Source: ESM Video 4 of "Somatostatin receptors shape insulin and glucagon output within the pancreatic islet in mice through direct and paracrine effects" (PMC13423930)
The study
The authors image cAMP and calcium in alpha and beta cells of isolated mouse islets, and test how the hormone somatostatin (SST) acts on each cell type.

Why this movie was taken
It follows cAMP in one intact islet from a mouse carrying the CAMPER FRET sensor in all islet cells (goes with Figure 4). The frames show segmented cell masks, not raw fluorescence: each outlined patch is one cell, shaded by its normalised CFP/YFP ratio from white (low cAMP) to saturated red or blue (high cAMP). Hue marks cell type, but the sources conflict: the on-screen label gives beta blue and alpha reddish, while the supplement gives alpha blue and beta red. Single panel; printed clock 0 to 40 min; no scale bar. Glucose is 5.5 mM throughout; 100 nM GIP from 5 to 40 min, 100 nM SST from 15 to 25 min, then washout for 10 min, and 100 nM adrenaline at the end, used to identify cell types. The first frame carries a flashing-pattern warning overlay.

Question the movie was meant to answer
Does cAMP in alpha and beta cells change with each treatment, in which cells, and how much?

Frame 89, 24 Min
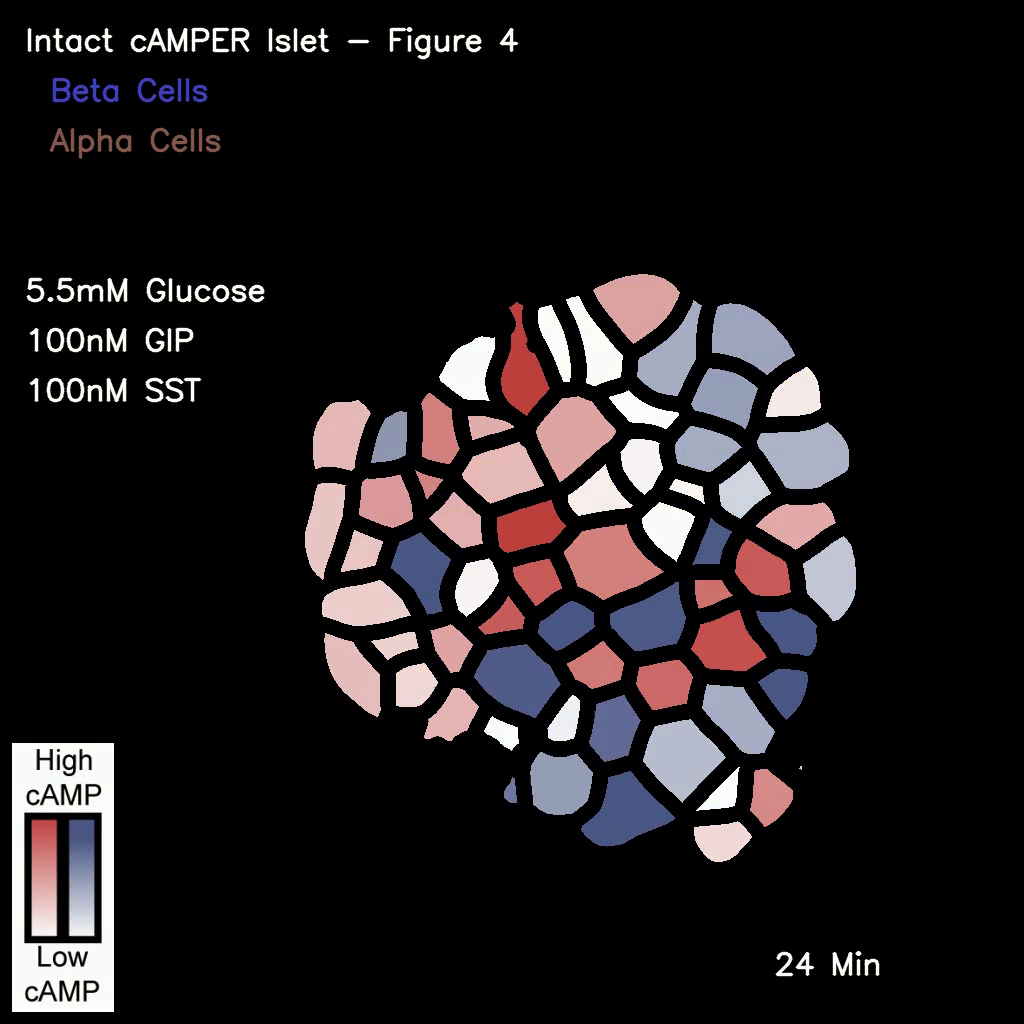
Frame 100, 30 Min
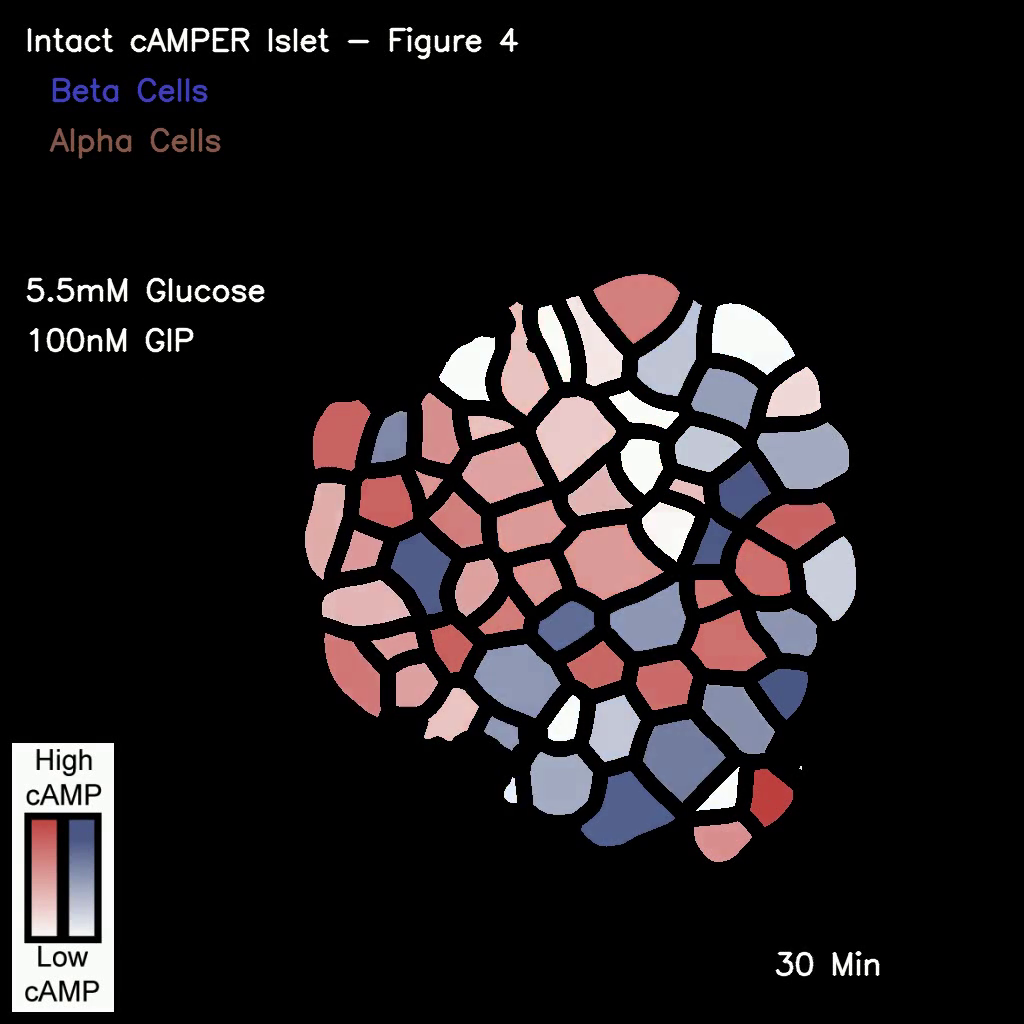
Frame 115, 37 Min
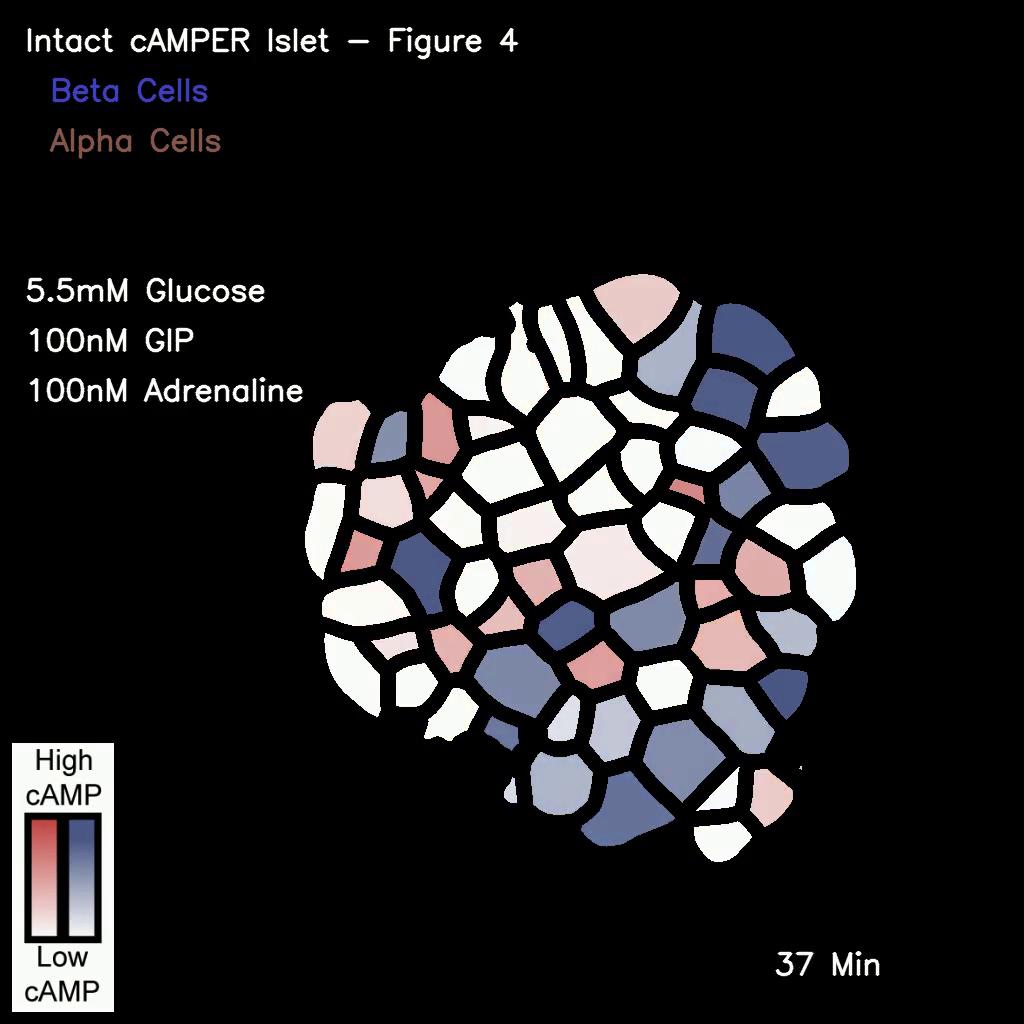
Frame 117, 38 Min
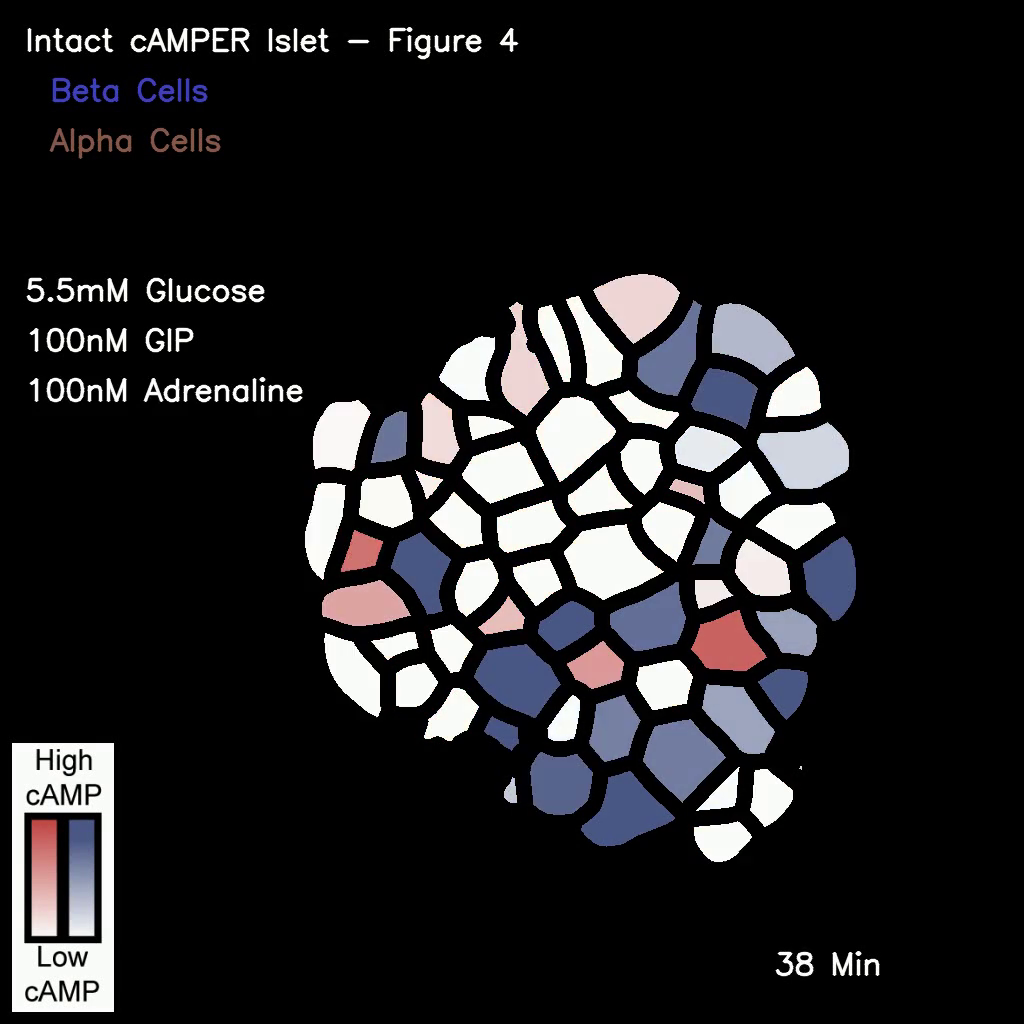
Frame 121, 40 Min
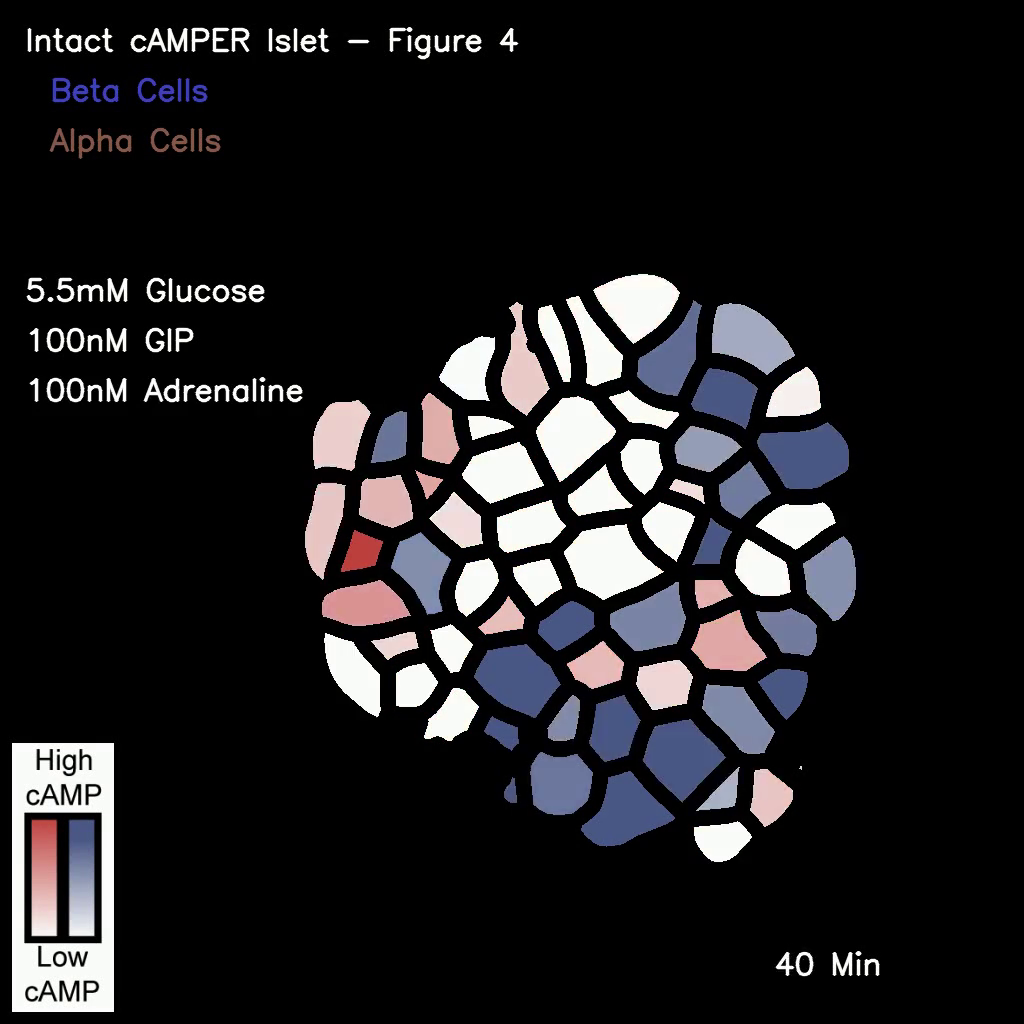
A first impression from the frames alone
Beta cells that keep or regain cAMP under adrenaline mostly lie beside alpha cells. Seen: at 37 min the large upper interior beta cells, mostly surrounded by other beta cells, are at the floor. The beta cells still coloured are mostly next to alpha-class cells: around the two central alpha cells, among the lower alpha group, and beside the isolated left-flank alpha cells. The right-side cell that surges at 38 min and the left-flank cell that reaches the ceiling at 40 min both fit. Exceptions exist: some beta cells bordering alpha cells at the right and upper right are at the floor. Established: glucagon can raise beta-cell cAMP through Gs-coupled glucagon and GLP-1 receptors, and adrenaline stimulates glucagon release. Inference: alpha cells driven by adrenaline may locally counter alpha2/Gi inhibition in their beta neighbours, so the escape would come from the neighbourhood rather than a beta subtype. Optical bleed from bright alpha neighbours into the masks is the main rival.

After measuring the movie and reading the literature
Leftover beta-cell cAMP leans towards alpha neighbours
When adrenaline shuts down the signal molecule cAMP in insulin-making beta cells, those with more of their border on glucagon-making alpha cells tend to keep a little more of it in one islet, a second islet leans the same way without proving it, and light mixing between cells could give the same picture.

What cannot be tested comes first. The masks are flat-filled, so bleed-through cannot be checked by comparing edge with centre, and no glucagon-receptor blocker was used. The second islet leans the same way without passing the spatial test.

Adrenaline raises cAMP in islet alpha cells and lowers it in beta cells. The first reader saw that the beta cells escaping this shutdown lie beside alpha cells. Red is beta. In the first adrenaline frame 14 of 39 beta cells are clearly coloured and all 14 border an alpha mask, but so do 16 of the other 25. Later, 7 of 8 coloured beta cells border alpha against 23 of 31 others, no real difference. Yes-or-no contact is thus a poor summary, since most beta cells here touch an alpha cell.

The share of border does better. Its correlation with residual cAMP is 0.33, not significant against patchy random maps (p=0.13). Adjusted for position it is 0.54 (spatial p=0.002), and with all covariates 0.44 (p=0.0045). This overturned my initial preference for regional variation. The tie is strongest under adrenaline, absent at baseline and during GIP, but already suggestive during SST (0.34) and just before adrenaline (0.32).

ESM Video 6, 57 beta cells, gives 0.26; adjusted for position 0.27, spatial p 0.11-0.15. A curved position trend removes it. Its three strongest residual cells have 0-6% alpha border. Injected effects show that a large contact effect there would usually have been detected.

Cause is open. Optical mixing (38%) fits the timing by treatment: the link appears when alpha masks are bright and beta dark, and the described correction covers alpha calcium masks only. Local glucagon (27%) predicts the same. Against both, 4 of 9 heavily bordered beta cells are at the floor, the brightness of alpha neighbours does not predict the residual, and neighbour-specific timing is missing. Plain differences between beta cells (30%) remain possible: residuals under adrenaline and SST are related in both islets.

The paper uses adrenaline to identify cells and plots averages, including the beta rebound. It argues from SSTR2 block, dissociation and exendin 9-39 that alpha glucagon raises beta cAMP; Fig. 7's dissociated cells show no adrenaline step, so they are no control. I found no paper mapping beta cAMP residual by alpha contact. I claim a moderate tendency in one islet, unproven in the second, with untested cause. Raw FRET from all nine islets with receptor blockers would settle it.

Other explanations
(1) Cell-to-cell differences in Gi suppression, with contact incidental: about 30%. FOR: adrenaline residual tracks each cell's SST residual (rho 0.38; Video 6 0.54) and resembles beta neighbours (0.32; 0.40); Video 6 residual follows vertical position (0.42); its three strongest cells have 0-6% alpha contact; per-cell normalisation and a floor holding 20-32 of 39 beta cells exaggerate differences. AGAINST: I favoured this before; position adjustment strengthened the movie 4 tie instead of removing it, and it survives SST adjustment there (0.47, p=0.002); only 4 of 8 residual cells had an above-median SST level in movie 4 (9 of 9 in Video 6); frame-115 levels are not clustered.

(2) Local glucagon on beta GLP1R/GCGR: about 27%. FOR: established pathway and the paper's own model; strongest under adrenaline; survives covariates in movie 4; Video 6 shows contact tie only under adrenaline. AGAINST: high-contact floor cells, no neighbour timing, no dependence on neighbour alpha level, weak replication; already a tendency in SST in movie 4, when alpha cAMP is reduced. No blocker was applied, so untested.

(3) Wrong or mixed identity: about 5%. Identity rests partly on the adrenaline response; blue mask 7 is at the floor under adrenaline.

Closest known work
Nearest opened: PMC13423930 (source): alpha glucagon raising beta cAMP in intact islets, lost on dissociation; stimulus is SSTR2 block, class averages only. What would be left as new: per-cell dependence on alpha contact, under adrenaline.
PMC8789663 (opened, passages): intra-islet glucagon acts on adjacent rat beta cells through GcgR/GLP-1R and cAMP; secretion, not spatial, not adrenaline.
PMC9640998 (opened, passages): adrenaline silences beta and activates alpha Ca2+; says glucagon from sympathetically activated alpha cells can stimulate insulin release; no cAMP map.
PMC12544172 (opened, passages): chimeric islets with or without alpha/delta cells; pooled readouts.
PMC8471175, PMC9360487, PMC7476996 (search openings only): glucagon-to-beta paracrine action.
PMC8047901: not available, title only.

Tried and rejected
My first reading, that regional variation explains the tie, predicted that position adjustment would remove it; in movie 4 it rose (0.33 to 0.54), so I withdrew it as favourite. In Video 6 quadratic position did remove it (0.09). Presence/absence of contact: works in frame 115, fails in 116-121. Baseline normalisation alone: rho stays 0.30. Neighbour-specific timing: none in movie 4 (-0.18 v 0.02, p=0.57), opposite in Video 6 (0.28 v 0.37, p=0.04). Adjusting for mean residual of beta neighbours: movie 4 0.35, p=0.03; Video 6 0.13, p=0.35. Injection control: an effect of 0.2-0.3 of alpha level at full contact is detected in 53-76% (movie 4) and 84-98% (Video 6), so Video 6 argues against a large effect. Many variants were tried and p values are not corrected for that. A check failed on syntax, redone in 15.

